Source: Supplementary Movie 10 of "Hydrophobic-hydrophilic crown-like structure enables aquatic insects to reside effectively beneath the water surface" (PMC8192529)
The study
The authors examine larvae of the meniscus midge Dixa longistyla, which live just under the water surface with the ventral side towards it. The ventral side of the hind segments carries five crown-like structures with water-attracting (hydrophilic) and water-repelling (hydrophobic) regions. The study tests what these regions do, using microscopy, contact-angle measurement, pull-off tests and swimming videos.

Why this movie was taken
It is the treated condition of the swimming experiment, to be compared with untreated Dixa larvae filmed separately. Sunflower seed oil was applied with forceps tips to the hydrophilic region of all five crowns, making it hydrophobic (water contact angle 120°). Larvae were then washed twice in distilled water and put back in water. Ordinary video with no fluorescent marker; colours carry no label. The first frame shows a small larva in a wide view and the last a larva much closer up, so magnification differs within the file. The views are probably from above, but are not labelled. No clock or scale bar is visible in these two frames; frame rate and playback speed are not stated for this movie.

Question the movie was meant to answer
How do larvae move, and how is the body oriented, when the hydrophilic part of the crowns has been made hydrophobic?

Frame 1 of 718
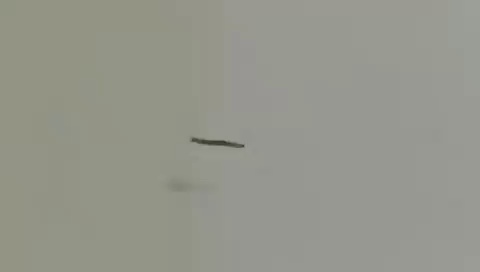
The animal is a Dixa larva, an air-breathing insect that lives just under the water surface, with the ventral side of its hind segments turned up toward it. Dixid larvae generally swim by bending the body sideways into a U and straightening it, while the tail spiracles take air at the surface. Five ventral crowns contact the surface film. Their hydrophilic parts should let water wet and cling to the cuticle, while their hydrophobic parts repel it and limit how far it spreads. Together they probably hold the larva at a set height and orientation while leaving it free to slide. Here oil has made the wettable parts repel water, so the experiment asks whether posture and swimming depend on that contrast within each crown.

At the start, the treated larva lies nearly straight and horizontal, with only a slight bend and no U-shaped flexure; one frame cannot show whether it is resting or between strokes. Its shadow falls well apart from the body, so the larva is held above the bottom, probably at the surface. The shadow is broader and darker at one end, which could mean that a curved water surface around that part is deflecting light, though a tilted body could do the same. Head, tail and ventral side cannot be told apart at this magnification, so any change in orientation remains open.

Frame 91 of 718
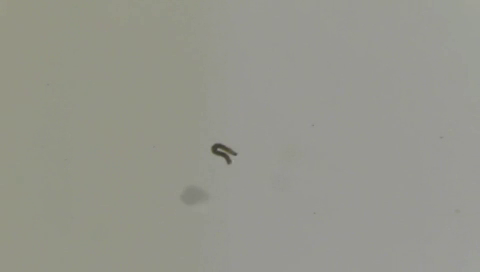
The larva is now actively swimming: muscles on one side shorten, fold the body into a U and let it open again. Four strokes follow one another. The first two bend it to the same side; in the second the head hooks back until it meets the tail. The next two bend it to the opposite side, and in both the hind body curls first while the front stays nearly straight. Here the fourth is just reopening. Oil has not abolished the stroke, but these strokes swing the heading by about 45 degrees and shift the body's centre by only about a fifth of a body length. An untreated Dixa larva filmed in a similar wide view keeps its hind body nearly straight, hooks the front half alternately left and right, and travels more than three body lengths in about the same number of frames. The oiled hind segments are therefore probably poorly held by the surface, so they swing instead of steering the push, although filming conditions differ.

Head and tail can now be told apart: the narrow dark-tipped end is probably the head, the forked end the tail. The broad, at times bright-rimmed shadow follows the hind body, suggesting that these segments bend the surface. It fits a downward dimple, as water-repellent cuticle can produce; the untreated larva casts only a thin, body-shaped shadow. Wetting state and ventral orientation remain unresolved.

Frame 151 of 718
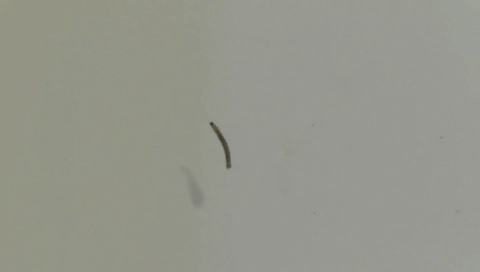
The larva finishes one stroke, makes one more, and comes to rest almost where it began, so over this interval bending mainly turns it. The tight U opens from the tail forward: the hind body straightens first while the front is still folded, which leaves a kink behind the head. After bowing gently to the opposite side, the larva curls quickly again between about frames 113 and 121. The body passes through an S, with the sharpest bend in the hind half, then a U, and springs open. Muscles on opposite sides are thus probably shortening at different levels, and this stroke starts toward the rear rather than the head. The body then relaxes into a shallow arc and holds it, with a net shift of about a seventh of a body length.

The hind body's shadow is broadest and bright-ended just as the larva straightens, then shrinks to a teardrop tapering into a thin shadow under the front end. The hind segments are thus probably still deforming the surface at rest, but less than during the stroke, while the front segments barely disturb it. A change in tilt or depth could contribute. Oil has not visibly detached the hind body, but which side faces up remains unresolved.

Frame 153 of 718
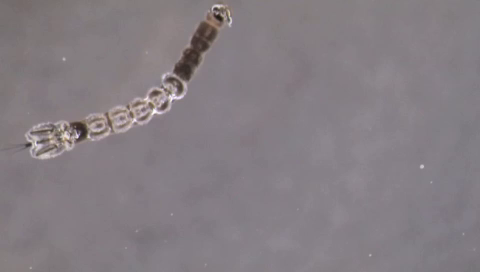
The larva is now seen at much higher magnification, after a cut to what may be another moment or animal, so its different bend and heading are not a movement. The gain is anatomical. Five consecutive hind segments each carry a bright, ring-like rim, matching the five crowns, which face the viewer. Untreated Dixa larvae resting at the surface show the same row of five bright rings when filmed from above, so the ventral side is probably still up after oiling, which begins to answer the orientation question left open earlier.

In untreated larvae seen closer, each ring is a dense fringe of hairs around a darker oval. The bright rims here therefore probably mark that fringe and the trapped air or curved water surface it holds, which bend light. The dark front segments lack such rims and are probably wetted and submerged, supporting the earlier inference that only the hind body deforms the surface. Oil may let air cover the normally wetted areas, but this still view cannot show that.

The head with its mouthparts and the lobed tail, ending in a slender bristled process, support the earlier head-tail assignment. The tail also has bright edges, consistent with surface contact for breathing.

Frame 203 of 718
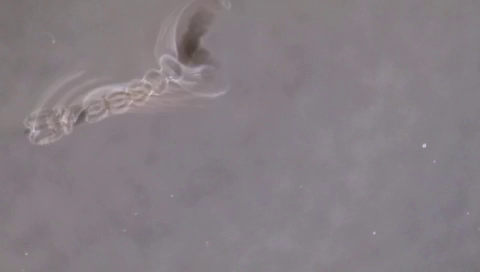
The treated larva rests for most of this interval, then launches a sudden flexion stroke. During rest the bend behind the front segments holds its shape, and all five rims keep their form with the same face toward the viewer, so the hind body does not roll. The larva shifts slowly in step with nearby suspended particles, so drifting water or a moving camera explains this displacement better than swimming. A stable, undistorted set of rims fits a steady balance of surface tension, weight and buoyancy that needs no visible swimming effort.

The stroke begins within a few frames. Faint resting crowns remain visible beneath bright arcs sweeping from the tail and body, because the exposure or frame blending mixes rest with movement. The muscles probably fold the body sideways, with both ends swinging. The bright arcs suggest that light-bending surfaces travel with the cuticle, perhaps as attached air or menisci. Blur hides the bend's direction, and whether the ventral side stays up mid-stroke.

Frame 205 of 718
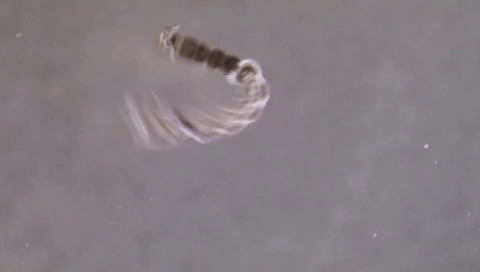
The treated larva has folded into a U within two frames, so oil on the crowns does not prevent a full, rapid flexion stroke. The dark front segments double back over the hind body, hinging around the most forward crowns on the side where it was already slightly bent at rest. Longitudinal muscles on that concave side are probably shortening. The head and front segments look fairly sharp while the tail is smeared sideways, so the hind body is now sweeping faster. The front has therefore settled before the rear, but this cannot show which end started the stroke, or whether the tail is still closing or already reopening.

The bend has moved well ahead of its former position, and the body's centre has shifted by roughly a quarter of a body length, while nearby particles hardly move. This is movement by the larva, partly through reshaping.

The most forward crown keeps its ring and a fringe of hairs facing the viewer. At least there, the ventral side probably stays up during the stroke, while blur leaves the rear crowns unresolved.

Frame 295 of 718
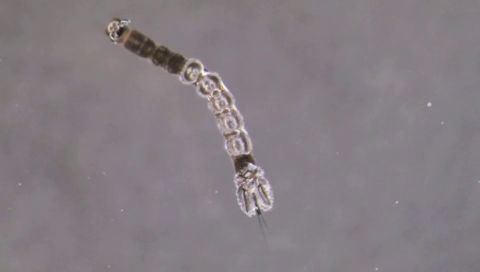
The treated larva ends this stroke by unfolding quickly, then drifts and relaxes. By frame 220 the tight U has opened to roughly a right angle hinged at the two front crowns. From there the hind body swings out ever more slowly into a shallow arc, and the sampled frames show no counter-bend to the other side. This slowing fits relaxing muscles and springy cuticle damped by water drag.

The front segments glide head-first about a quarter of a body length, slowing at a similar pace, while the tail swings the opposite way. Much of the displacement is therefore reshaping, with little net travel. Nearby particles drift by different amounts and also slow down, so camera movement alone cannot explain them; the stroke probably stirred the water.

All five crowns and the tail reappear bright-rimmed with the same face toward the viewer, including the rear crowns hidden by blur. The larva thus finishes the stroke still ventral side up, if the view is from above, and the oil has caused no visible lasting roll.

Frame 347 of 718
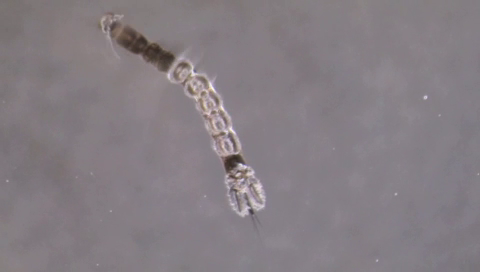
The treated larva rests through nearly all of this interval, then appears to begin another flexion stroke. From frame 295 to 338 it keeps its shallow arc and slides slowly alongside nearby particles, so it is probably carried by residual water flow rather than swimming. The five crowns and the tail keep their bright rims and the same face toward the viewer, so the posture again holds between strokes with no visible effort.

In the current frame the head and front segments blur and faint streaks appear, on the concave side beside the head and on the convex side beside the front crowns. This fits the front end swinging inward as the bend pushes outward, probably because longitudinal muscles on the concave side are shortening again. The rear crowns and tail remain comparatively sharp, which supports bending that starts forward and spreads backward. However, the frame mixes rest and movement, so the order and the stroke's direction are still tentative.

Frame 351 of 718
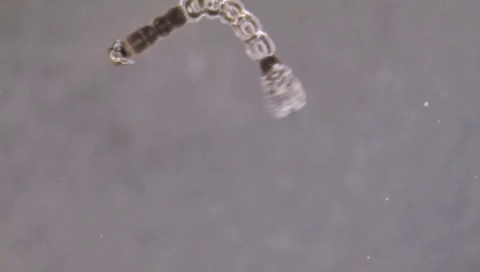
The larva completes the stroke it was beginning: it folds into a tight U almost at once, toward the side that was concave at rest, then opens to roughly a right angle by the current frame. The bend now spans the front crowns. Around the fold, at frame 349, both the head and the whole hind body are smeared while the segments next to the front crowns stay fairly sharp, so both arms swing about that hinge. In the reopening, the tail alone is still smeared. The tail therefore comes to rest last, but the fold itself does not show a clear front-to-back order.

The body as a whole shifts toward its convex side by roughly a quarter to a third of a body length, while nearby particles barely move. Both closing ends probably push water into the concavity, and the reaction drives the body the other way. This stroke therefore produces real displacement as well as reshaping, though mostly sideways.

The visible crowns, partly out of view at the front, again show the same face, so the treated larva has not visibly rolled by this point; blur hides the fold itself.

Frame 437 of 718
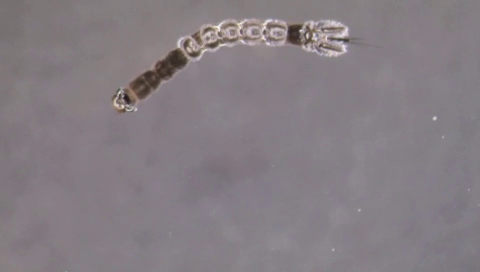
The treated larva finishes this stroke passively, opening from a right angle to a shallow arc. The tail swings outward fastest at first, then slows and almost stops, again with no visible counter-bend. That repeats the earlier recovery and supports relaxing muscles and springy cuticle working against water drag, rather than a second active stroke.

The front segments barely change heading but slide toward the concave side as the tail swings the other way. These movements largely offset each other, so reopening mostly reshapes the body and adds little travel. Particles on the concave side drift headward while one beyond the tail takes a different path, and both slow as the body does; the stroke probably left a swirl that camera movement alone cannot explain.

All five crowns return to view with their rims toward the viewer, and the tail lobes and bristled process sharpen. A second full stroke has therefore left no visible roll or detachment despite the oil.

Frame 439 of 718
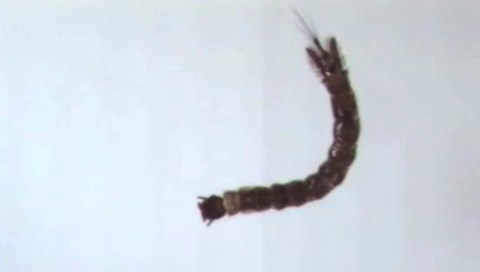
The treated larva now appears in a new shot under different lighting, so the new heading and the deeper, smooth bend of about a right angle are not a movement over these two frames, and it may be another animal. The body is fairly sharp, so the larva is still or moving slowly, but one frame cannot show whether it is holding this curve, closing or reopening.

The biological question here is orientation. The five complete crown rims seen before are missing; only small glints remain, mostly along the concave side of the hind segments. The larva may have rolled so that its crowns face sideways or away, or it may have lost surface contact. Equally, bright backlighting could hide the rims by making the cuticle a silhouette. The earlier finding of a stable ventral-up posture therefore cannot be extended to this shot.

The tail's paired fringed lobes are spread around the bristled process, but without bright edges, so contact with the surface for breathing is unconfirmed.

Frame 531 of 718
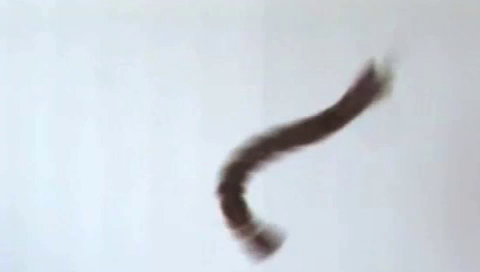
The treated larva rests in its deep curve for most of this interval, then launches a vigorous flexion stroke at about frame 519. Until then it keeps the right-angle bend and creeps head-first by only about two percent of its length. This shot is shown in slow motion: each picture is repeated over about four frames, and a regular brightness ripple, if it comes from mains lamps, suggests a few hundred pictures per second. The hold may therefore last only about a tenth of a second of real time, so it could be a pause between strokes rather than a posture kept by sustained muscle tension. The small glints on the hind segments hold their pattern, so the larva is not visibly rolling at rest, but which side faces up remains unresolved.

By the current frame the body forms an S. The front half has hooked toward the formerly convex side, while the hind body keeps a shallow bend in the old direction. Longitudinal muscles on opposite sides are thus probably shortening at different levels, and this stroke starts at the front, although passive lag of the tail could contribute. Earlier strokes need not have preceded it, but none can be excluded. A roll could also reverse the apparent bend, and blur hides the surface detail needed to test this.

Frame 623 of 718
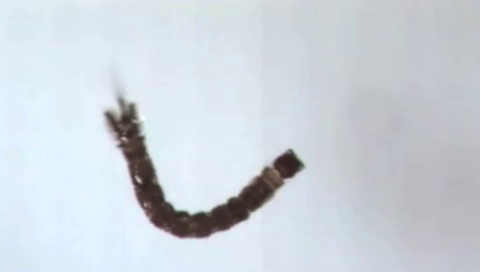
The treated larva completes a very tight flexion stroke, then unfolds. The front-led S closes into a loop by about frame 545, with the head meeting the hind body. The head then stays close to it until about 570, and both arms swing apart with the tail sweeping far around, reaching a deep U of somewhat under a right angle. The opening looks slow partly because this shot runs in slow motion, but it still takes longer than the closing. That fits relaxing muscles and springy cuticle working against drag, though active reopening is possible. The whole body also moves toward its convex side by about a third of its length, fastest as the loop closes and almost stopping by 593, so the stroke gives a real push followed by a short coast.

Concave segments bulge as they are compressed. The hind-segment glints, previously on the concave side, now run mostly along the convex side, which is the same flank of the body. The larva has thus probably bent the other way, because a simple roll would leave them concave. While the loop is tightest, however, the bright points at the base of the tail lobes vanish, and they return by about 593. The hind end may tilt or twist briefly, although blur and lighting could hide them. Complete crown rims remain absent, so sustained ventral-up posture is not demonstrated here, and surface detachment cannot be judged.

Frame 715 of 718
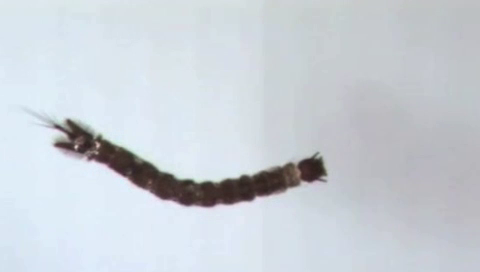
The treated larva ends its recovery by easing from a deep U into a shallow arc, slowing as it goes and showing no new stroke or counter-bend. The tail swings outward through the widest path while the front segments turn outward less. The middle of the bend moves toward the concave side as both ends spread, so these shifts largely offset each other and the body's centre moves by only about a twentieth of its length. Relaxing muscles and springy cuticle, damped by water drag, could explain this, and because the shot runs in slow motion the whole recovery probably takes only a fraction of a second.

As motion slows, the tail's fringed lobes and bristled process sharpen, and slender paired appendages, probably antennae or mouthparts, become distinct on the head. The bright points at the base of the tail lobes stay visible. The hind-segment glints dim but remain on the same flank, so the larva shows no lasting roll over this recovery. No complete crown rims return. In this shot swimming clearly survives the oil, but stable ventral-up posture and surface attachment remain unproven.

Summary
A Dixa larva hangs at the water surface by its hind body and swims by sideways flexion, with muscles on one side probably folding it into a U before it reopens. At frames 1–151 the oiled larva, in wide view, makes five strokes in both directions (about 19–25, 35–43, 63–69, 83–91, 113–121). It turns by more than a right angle yet ends about a tenth of a body length from its start. Three strokes begin with the hind body curling. The shadow suggests that the hind body dimples the surface.

At frames 153–437, much closer up, the larva alternates quiet drifting with two rapid strokes (about 203–205 and 347–351), each shifting it by roughly a quarter of a body length. Each then opens more slowly into a shallow arc. Five crowns keep the same face toward the viewer before and after both strokes.

At frames 439–718, a slow-motion shot of perhaps another animal, the larva holds a deep bend, hooks its front the opposite way by 531, forms a loop by 545, moves about a third of a body length and unfolds until 715. Complete crown rims are not visible.

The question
Oiled larvae still rest and swim with flexion strokes (25, 41, 69, 89, 119, 205, 349, 545), but in the wide view their heading swings and travel is small. The untreated Dixa larva of Supplementary Movie 9 keeps its hind body nearly straight, hooks its front half left and right in turn, and travels more than three body lengths in about 100 frames. This contrast fits the authors' caption, which says that the hind segments of oiled larvae slip or rotate, giving random directions. The slip is plausible here in the hind-led curls (65, 87, 115). The number of animals, handling effects and matching playback speeds are not shown, so one comparison cannot prove that oil is the cause.

Orientation is only partly answered. In the close view the crowns face the viewer at 153, 295, 347 and 437, as in untreated larvae filmed from above, so the larva is probably ventral side up between strokes. In the last shot brief twisting during the fold is possible (545–577), but a lasting roll is not visible. Absent rims there are weak evidence of detachment, since swimming untreated larvae also show mainly small glints on their crowns.

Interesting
1. In the wide view the oiled larva's hind body casts a broad, sometimes bright-ended shadow (53, 81, 101), whereas the untreated larva's shadow is thin and body-shaped. Oil may make the hind body press a dimple into the surface instead of being held close by wetted crowns. The difference is clear, its cause uncertain because dishes and lighting differ. Side views of oiled and untreated larvae under the same lamp could test this.

2. Strokes do not always start at the same end: the head leads at 35–37 and 523–531, the hind body at 63–67, 83–87 and 113–117. Untreated larvae, seen less fully, hook mainly the front half. Crowns that grip the surface may normally brace the hind body, so that losing the grip lets it swing. My confidence is moderate. Midline tracking of the same larvae before and after oiling, with a sham-handled group, could test it.

3. In the close views folding is much faster than reopening (203–220, 347–437, 519–715), with no counter-bend, which suggests elastic recoil against drag. In the wide view, however, the body can open as fast as it folds and pass straight into an opposite bend (25–29, 71–77, 91–97), so reopening may sometimes be active. Comparing it with that of anaesthetised larvae bent and released in water would separate the two.

